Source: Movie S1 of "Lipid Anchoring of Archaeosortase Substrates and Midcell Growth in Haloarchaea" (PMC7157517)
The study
The authors ask how some surface proteins are cut and attached to membrane lipid in H. volcanii, and how this relates to growth and shape. They study the peptidase archaeosortase A (ArtA) and two putative lipid-synthesis enzymes, HvPssA and HvPssD, using deletion mutants, protein assays and live imaging.

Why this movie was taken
To follow tagged proteins in living cells. Four labelled panels: FtsZ1-msfGFP (top left; comparison protein, earlier proposed to act in cell division), ArtA-msfGFP (top right), HvPssA-msfGFP (bottom left), HvPssD-msfGFP (bottom right). Each strain carries a chromosomal C-terminal fusion at the native gene in a ΔpyrE2 parent. Gray is phase contrast; green is the msfGFP fusion. Cells grow in a CellASIC microfluidic device. The caption states one image every 5 min for 12 h; the file has about 121 distinct frames and no clock in the frames shown, so the exact span is unsure. Scale bar 5 µm. The two right-hand panels appear to show the same field despite different labels; the paper does not explain this.

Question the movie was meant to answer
Where is each tagged protein in the cell, and does its distribution change as cells grow and divide?

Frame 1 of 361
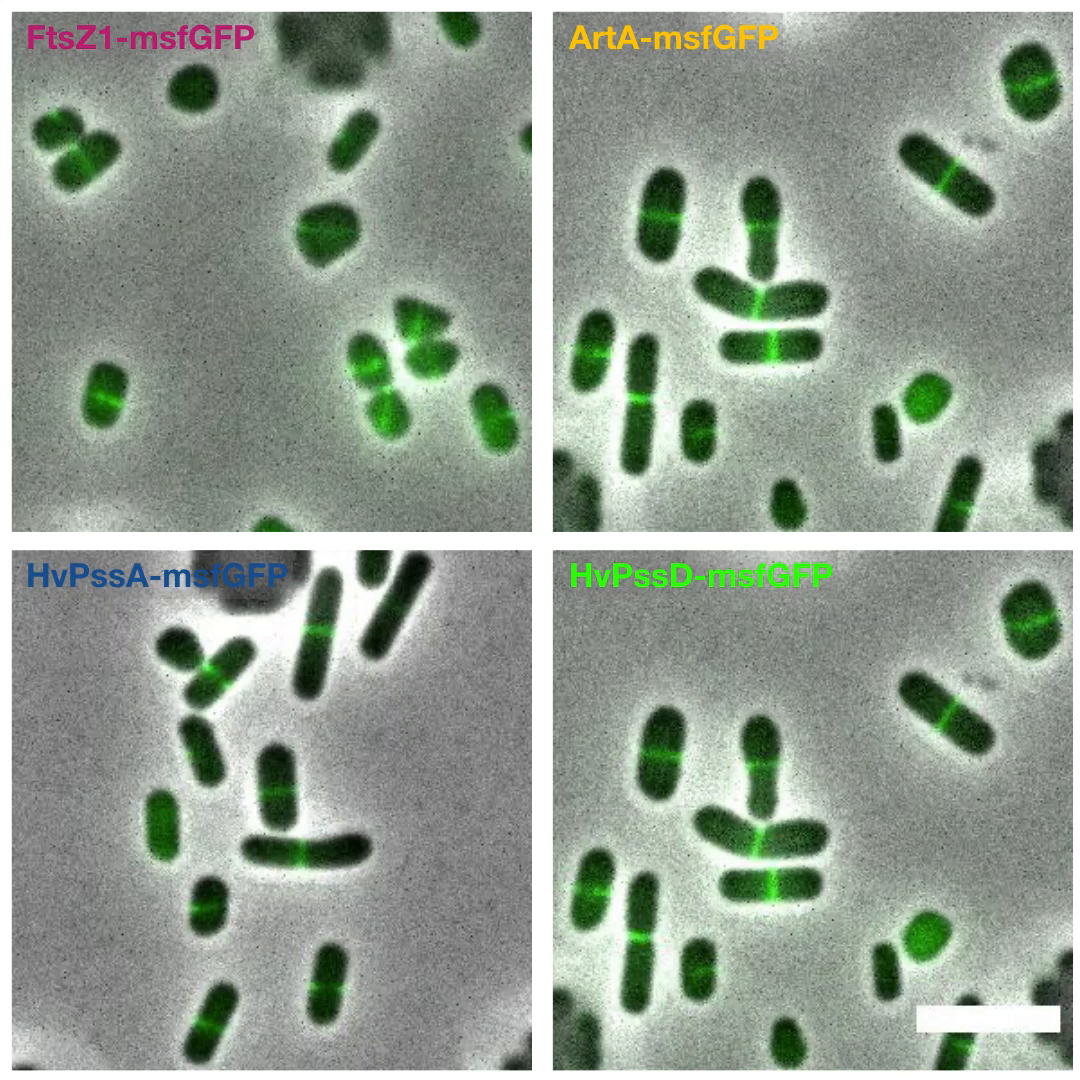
Haloferax volcanii is a salt-loving archaeon whose cells range from rods to flattened plates, enclosed by a glycoprotein S-layer rather than a rigid peptidoglycan wall. From other work, the tubulin homologue FtsZ1 forms a midcell ring that helps organise division. ArtA is a membrane peptidase that cuts certain surface proteins, including the S-layer glycoprotein, near their C-terminus so that they can be joined to lipid. HvPssA and HvPssD are proposed to make phosphatidylethanolamine-type lipid, possibly the anchor. The movie asks whether this processing machinery sits all over the membrane or at particular growth sites.

The population is already at mixed cell-cycle stages. FtsZ1 marks a band across many cells, and some are pinched there into two lobes. HvPssA also concentrates in a narrow band near midcell in most rods, and so does the fusion in the right-hand panels. These proteins therefore gather where FtsZ1 would be expected, including in rods that show no obvious constriction, so recruitment probably precedes visible pinching. Weaker signal fills the cell bodies, and a few cells glow evenly without a band, perhaps because they are between assemblies or unhealthy. Because both right-hand panels show the same cells, they cannot independently establish ArtA and HvPssD localisation.

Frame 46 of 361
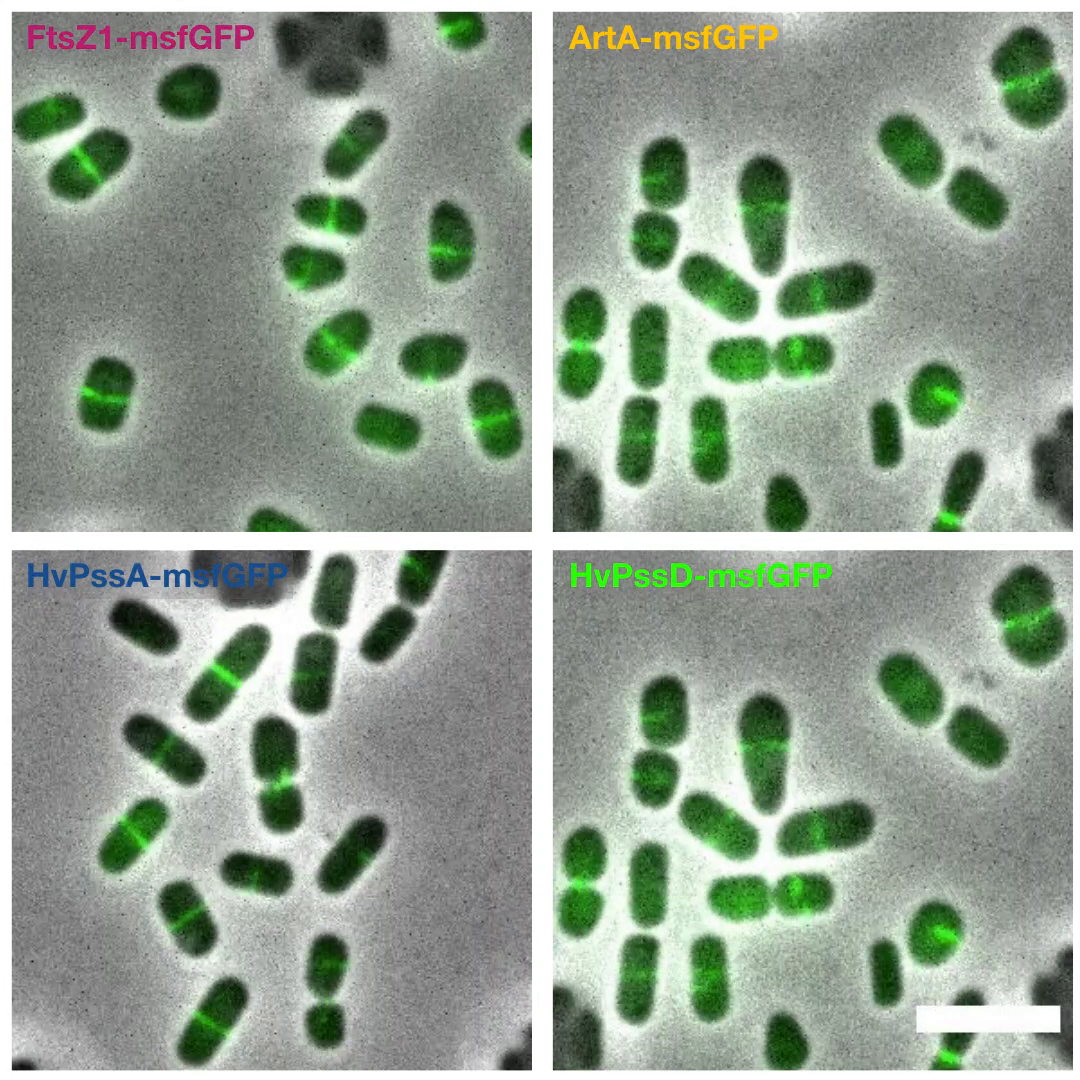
The labelled proteins are cycling with division: they hold a band at the future cut site, narrow with it, then disperse and reassemble in the daughters. In the HvPssA strain, a long bent rod's band shrinks to a bright spot as the cell pinches over three or four acquisitions (15-20 min at the stated rate) and is lost at separation. Faint bands then cross both daughters within a few acquisitions. The fusion in the right-hand panels leaves five finished divisions, and its daughters differ: both halves of the bent rod soon regain crossbands, whereas other newborns glow diffusely, probably as protein spreads through the membrane before recruitment.

The FtsZ1 plate is cut almost entirely from one side. A notch opens at one edge and deepens over about five acquisitions, while FtsZ1 is crowded ahead of it into a short bright spot at the far edge and then disperses. Closure of this flat cell therefore does not need an evenly shrinking ring. A daughter's new band lies across its own long axis, roughly perpendicular to the old plane.

An evenly glowing HvPssA cell has now formed a band, which favours my "between assemblies" reading over ill health. Because bands precede pinching, doubled membrane at a closing septum cannot alone explain them; recruitment by the division machinery is plausible but untested here.

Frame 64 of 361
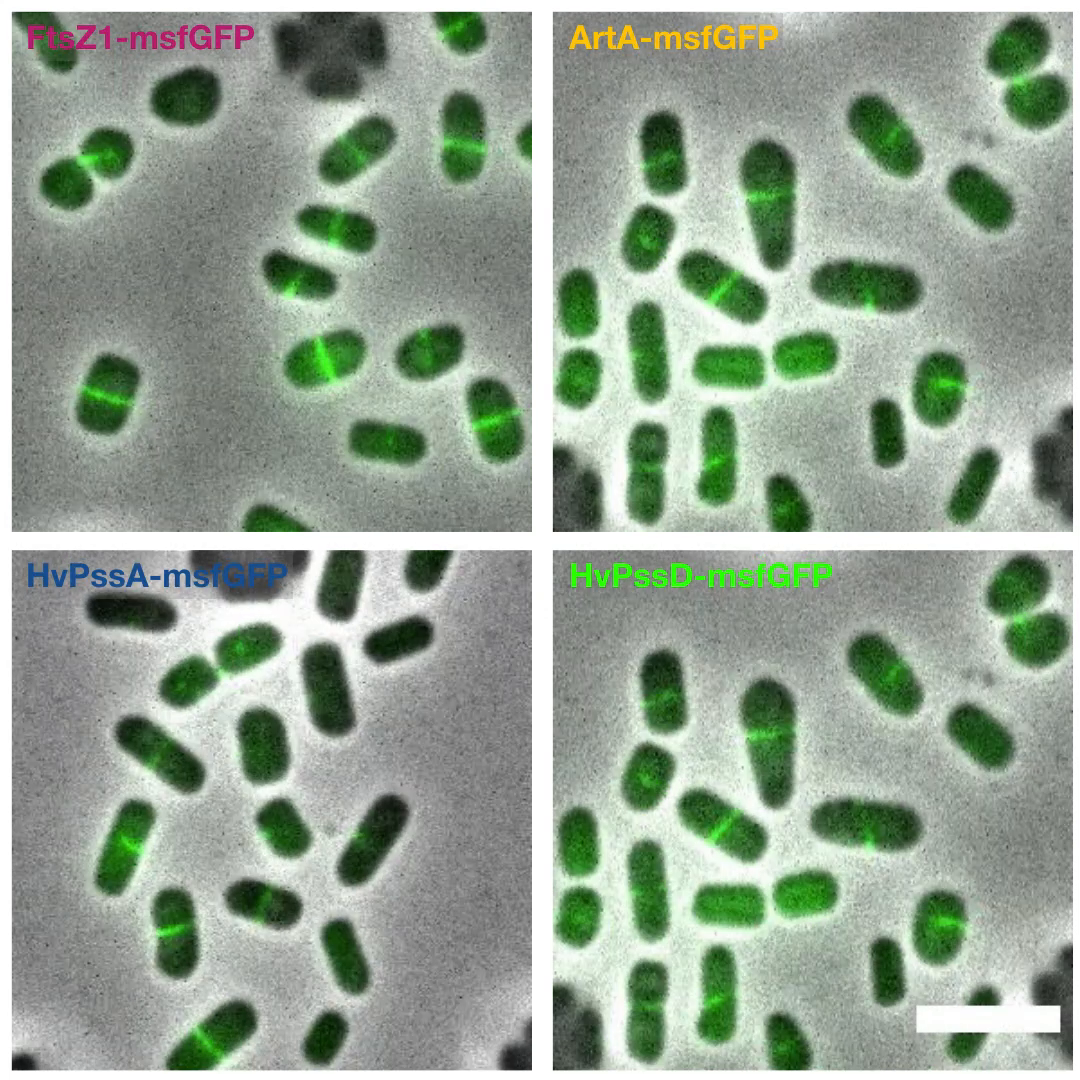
Cells seem to wait at the banded stage and then divide quickly. One long HvPssA rod goes from an unpinched band to two nearly parted daughters in about six acquisitions, roughly 30 min at the stated rate. HvPssA narrows with the neck to a bright spot, probably as the same protein is crowded into a shrinking ring, and has largely left the neck by the end. FtsZ1 likewise gathers at the waist of a newly pinched pair, while other FtsZ1 cells hold uncut bands throughout and some elongate. In the right-hand strain, a strongly banded plate cleaves within about three acquisitions.

The right-hand fusion leaves another finished neck, and both daughters glow diffusely. Two other cells there go from mostly diffuse signal to clear crossbands without pinching, again placing recruitment before constriction.

Early HvPssA bands are often unstable. One newborn's band collapses within about two acquisitions into a bright central focus, then goes diffuse while its smaller sister stays diffuse throughout. Another new daughter also loses a faint band. Patchy assembly or focus could explain this, so return to midcell is quick in some newborns but not lasting.

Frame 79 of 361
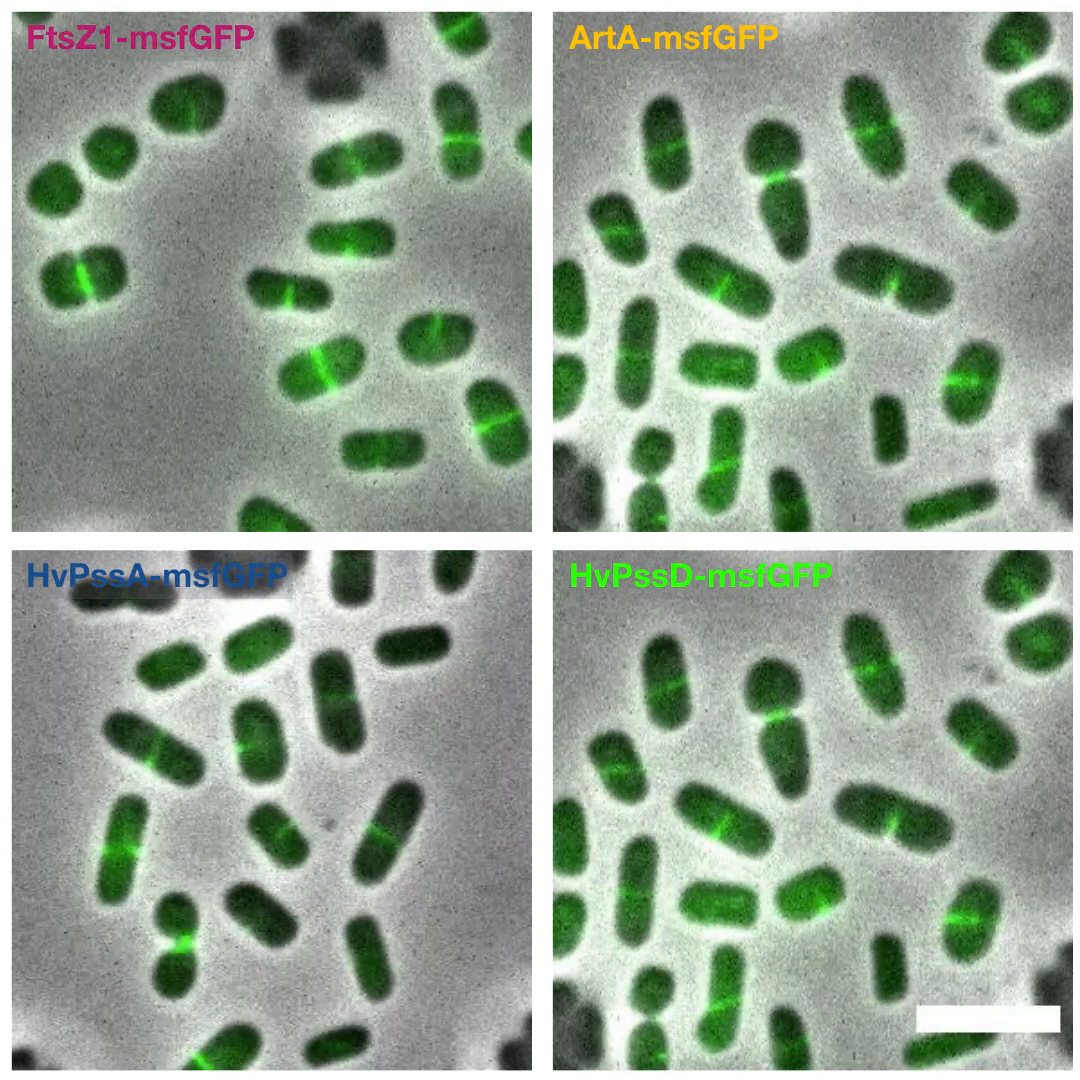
HvPssA appears to build its band gradually and reversibly, and only some bands go on to constrict. In one rod, a patch at one edge extends into a complete crossband, and a previously diffuse rod also gains a faint band. A plump neighbour gains only a one-sided patch. Three smaller cells are less steady: one band fades and returns, another is lost without pinching, and a third cell's edge patch appears and vanishes. Transient recruitment is plausible, though cell rolling or focus could hide part of a ring. The order of band, pinch and dispersal therefore holds for cells that divide, but is not followed by every band.

Where constriction does proceed here, it is quick and can be one-sided: an HvPssA rod is cut mainly from one flank, reaching a deep neck in about five acquisitions, with HvPssA crowded into a bright spot in the last bridge. Lopsided closure is therefore not special to the FtsZ1 plate. The right-hand fusion similarly stays at the neck of a tapered cell as it pinches into unequally shaped lobes. FtsZ1 disperses from the pair that has now separated, while a banded plate begins to form a waist.

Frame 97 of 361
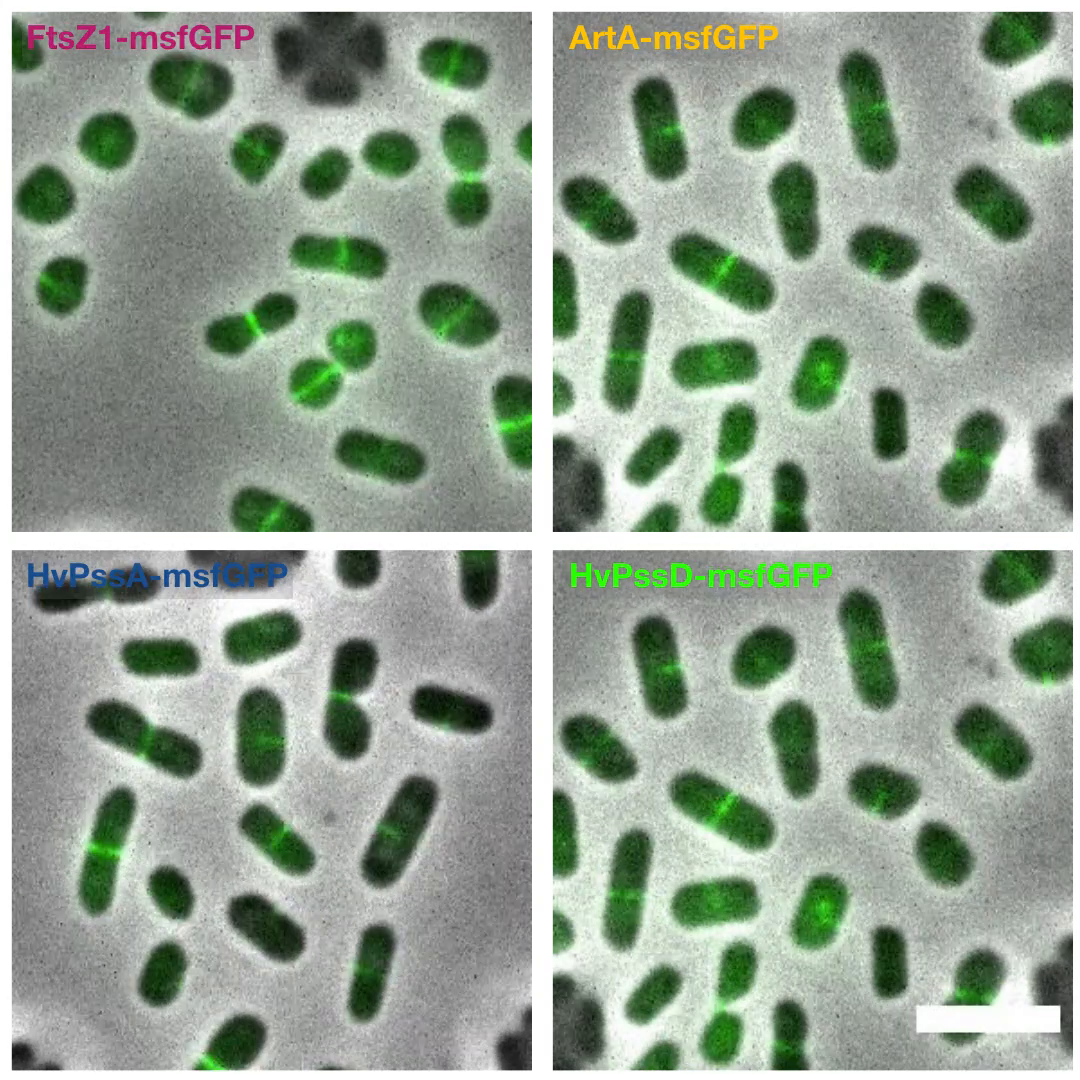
FtsZ1 can build a new band before sister cells have moved apart, as in other work where FtsZ1 reaches the next site soon after division and is thought to be reused from the septum (PMC8187382). One brightly banded cell pinches, crowds FtsZ1 into a spot at the neck, and about two acquisitions later one of the still-touching daughters carries a new band, running toward its sister and so roughly perpendicular to the old plane. The waisted plate does something similar as it closes: FtsZ1 briefly runs as a line through both daughters, at right angles to the cut. That speed suggests existing FtsZ1 is released and reused, though new synthesis cannot be excluded.

Return is uneven in every strain. An FtsZ1 rod that pinches and separates here leaves both daughters diffuse, as do the tapered right-hand cell and, after a brief patch, the deeply necked HvPssA rod. Another right-hand division gives one sister a faint patch and the other none. Separate strains cannot show whether the enzymes return later than FtsZ1.

In an HvPssA rod, even a faint band precedes a deep cut, initially indented more on one side, while a much brighter neighbour lengthens without pinching. Band brightness alone therefore does not predict division.

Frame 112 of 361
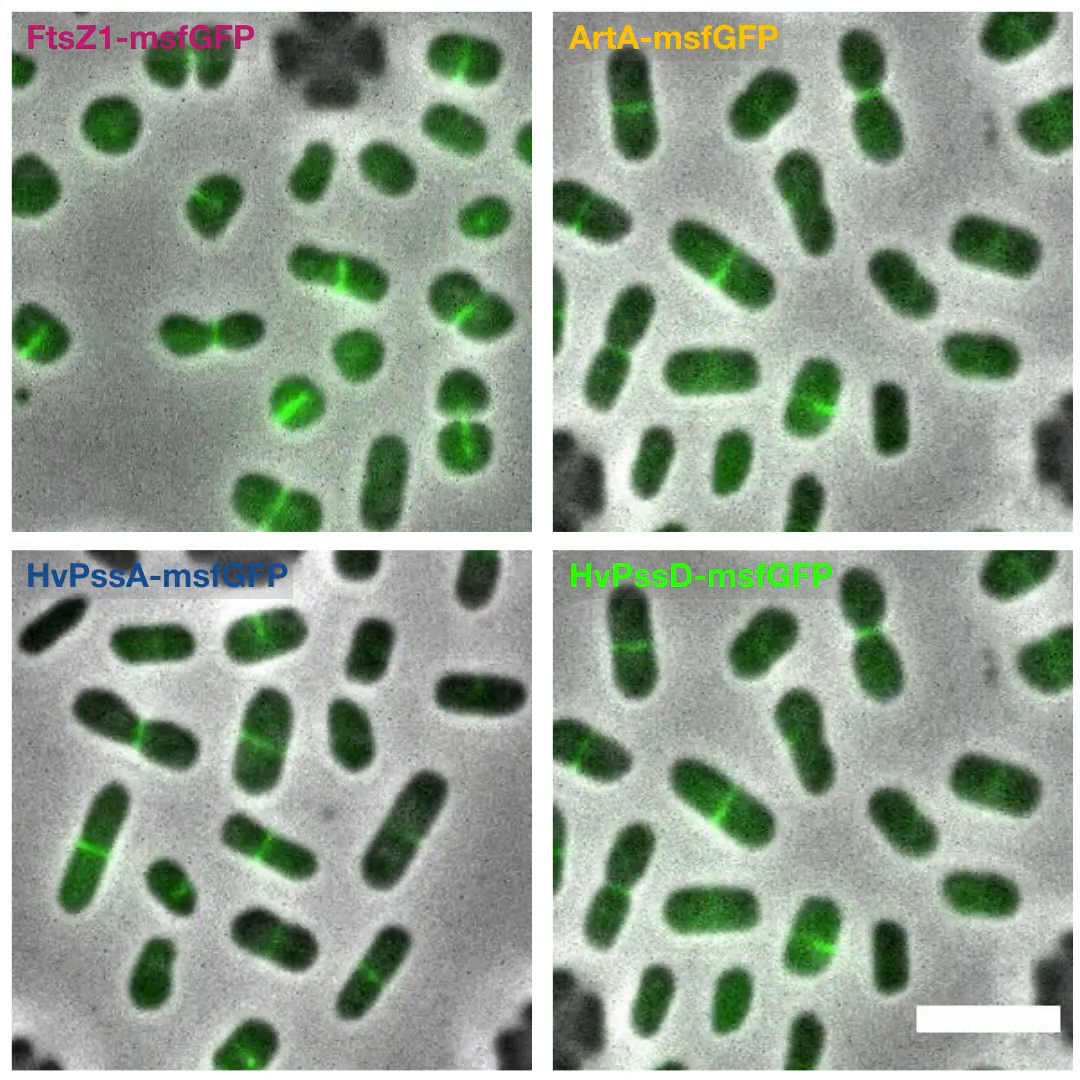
Constriction can start abruptly, proceed slowly, or stop part-way. In the right-hand strain, two long banded rods pinch deeply almost together; one goes from straight-sided to waisted within an acquisition or two, and its band shrinks with the neck. By contrast, an HvPssA rod already waisted at the start narrows only from about 1.0 to 0.75 µm in five acquisitions, with HvPssA still across its neck. A stretched FtsZ1 pair does not narrow at all: its neck stays near 0.7 µm with FtsZ1 in place. This is a stall in mid-constriction rather than a slow final cut, so a ring can be present without the membrane moving inward.

HvPssA leaves another completed division. A compact focus then appears in one daughter, away from the new pole, brightens, and is gone within about three acquisitions, probably a short-lived reassembly or collapsed ring material. Elsewhere, a plump cell's one-sided HvPssA patch becomes a full crossband, whereas a right-hand rod loses its patch.

FtsZ1's early band persists, somewhat shortened, in the daughter described before, now separated from its diffuse sister. A second touching pair also has one daughter banded toward its sister, strengthening the case for roughly perpendicular successive planes.

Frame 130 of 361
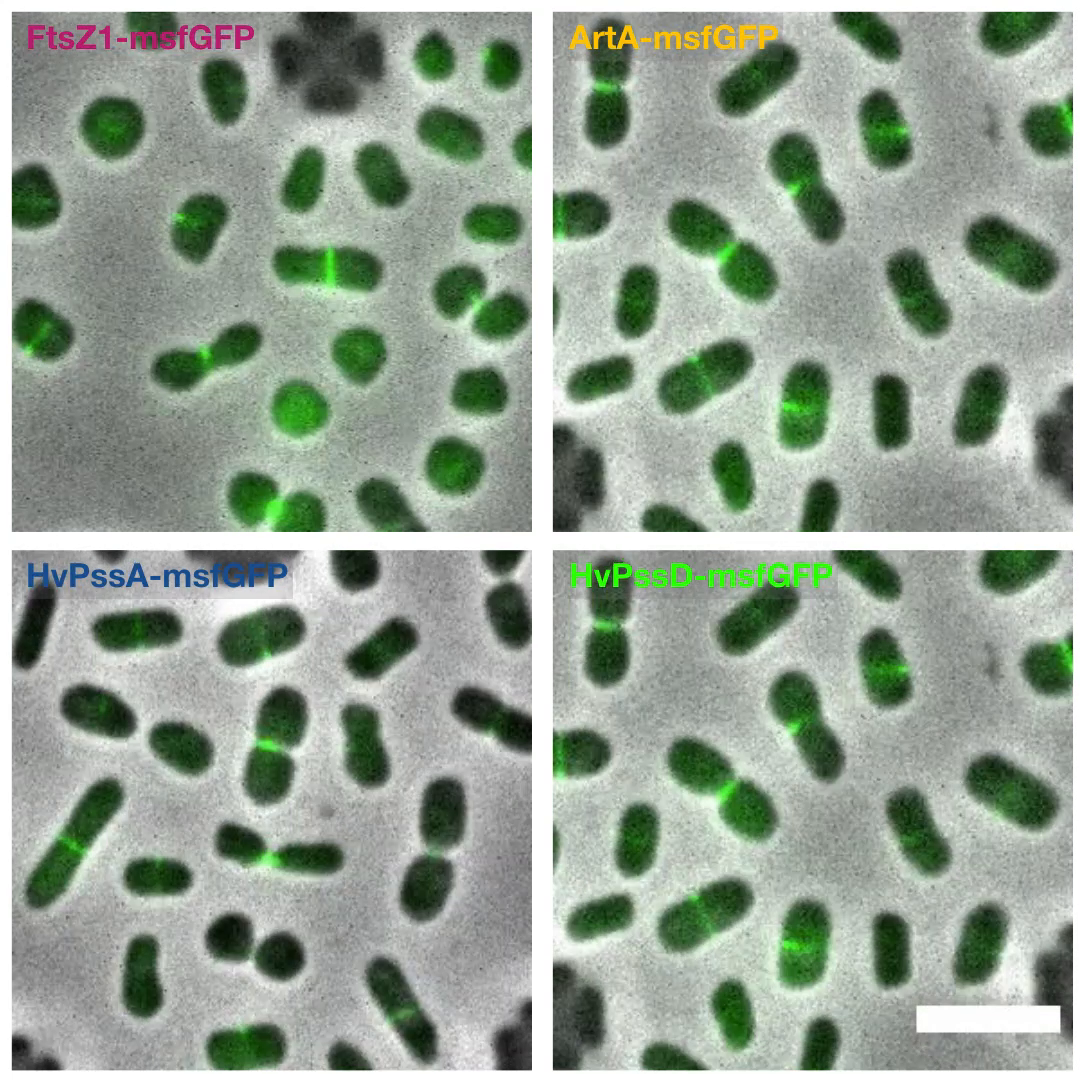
FtsZ1 assembly does not by itself commit a cell to divide. The daughter with the early, bright FtsZ1 band keeps it for about one acquisition, then the band collapses to a short patch and goes diffuse while the cell stays whole. In the second pair both sisters now carry bands pointing at each other, and both lose them within about four acquisitions as they part. These may be filaments reassembling from the old ring that fall apart, although rolling could hide some. Other work describes FtsZ1 as the hub that recruits division proteins and FtsZ2 as the one involved in constriction (PMC8187382), so FtsZ1 alone need not be able to cut.

HvPssA shows a committed course: one long rod's faint band sharpens over two or three acquisitions, the neck then closes within about two more, and the signal is nearly gone by the end. The slowly narrowing HvPssA rod also speeds up, closing from about 0.75 µm in two or three acquisitions before its spot fades. Other necks narrow to spots, yet the brightest long rod still does not pinch.

In the right-hand strain, one newborn regains a clear crossband while daughters of another division stay diffuse, so return is variable. The stretched FtsZ1 pair stays stalled, its neck still about 0.7 µm wide with FtsZ1 in place.

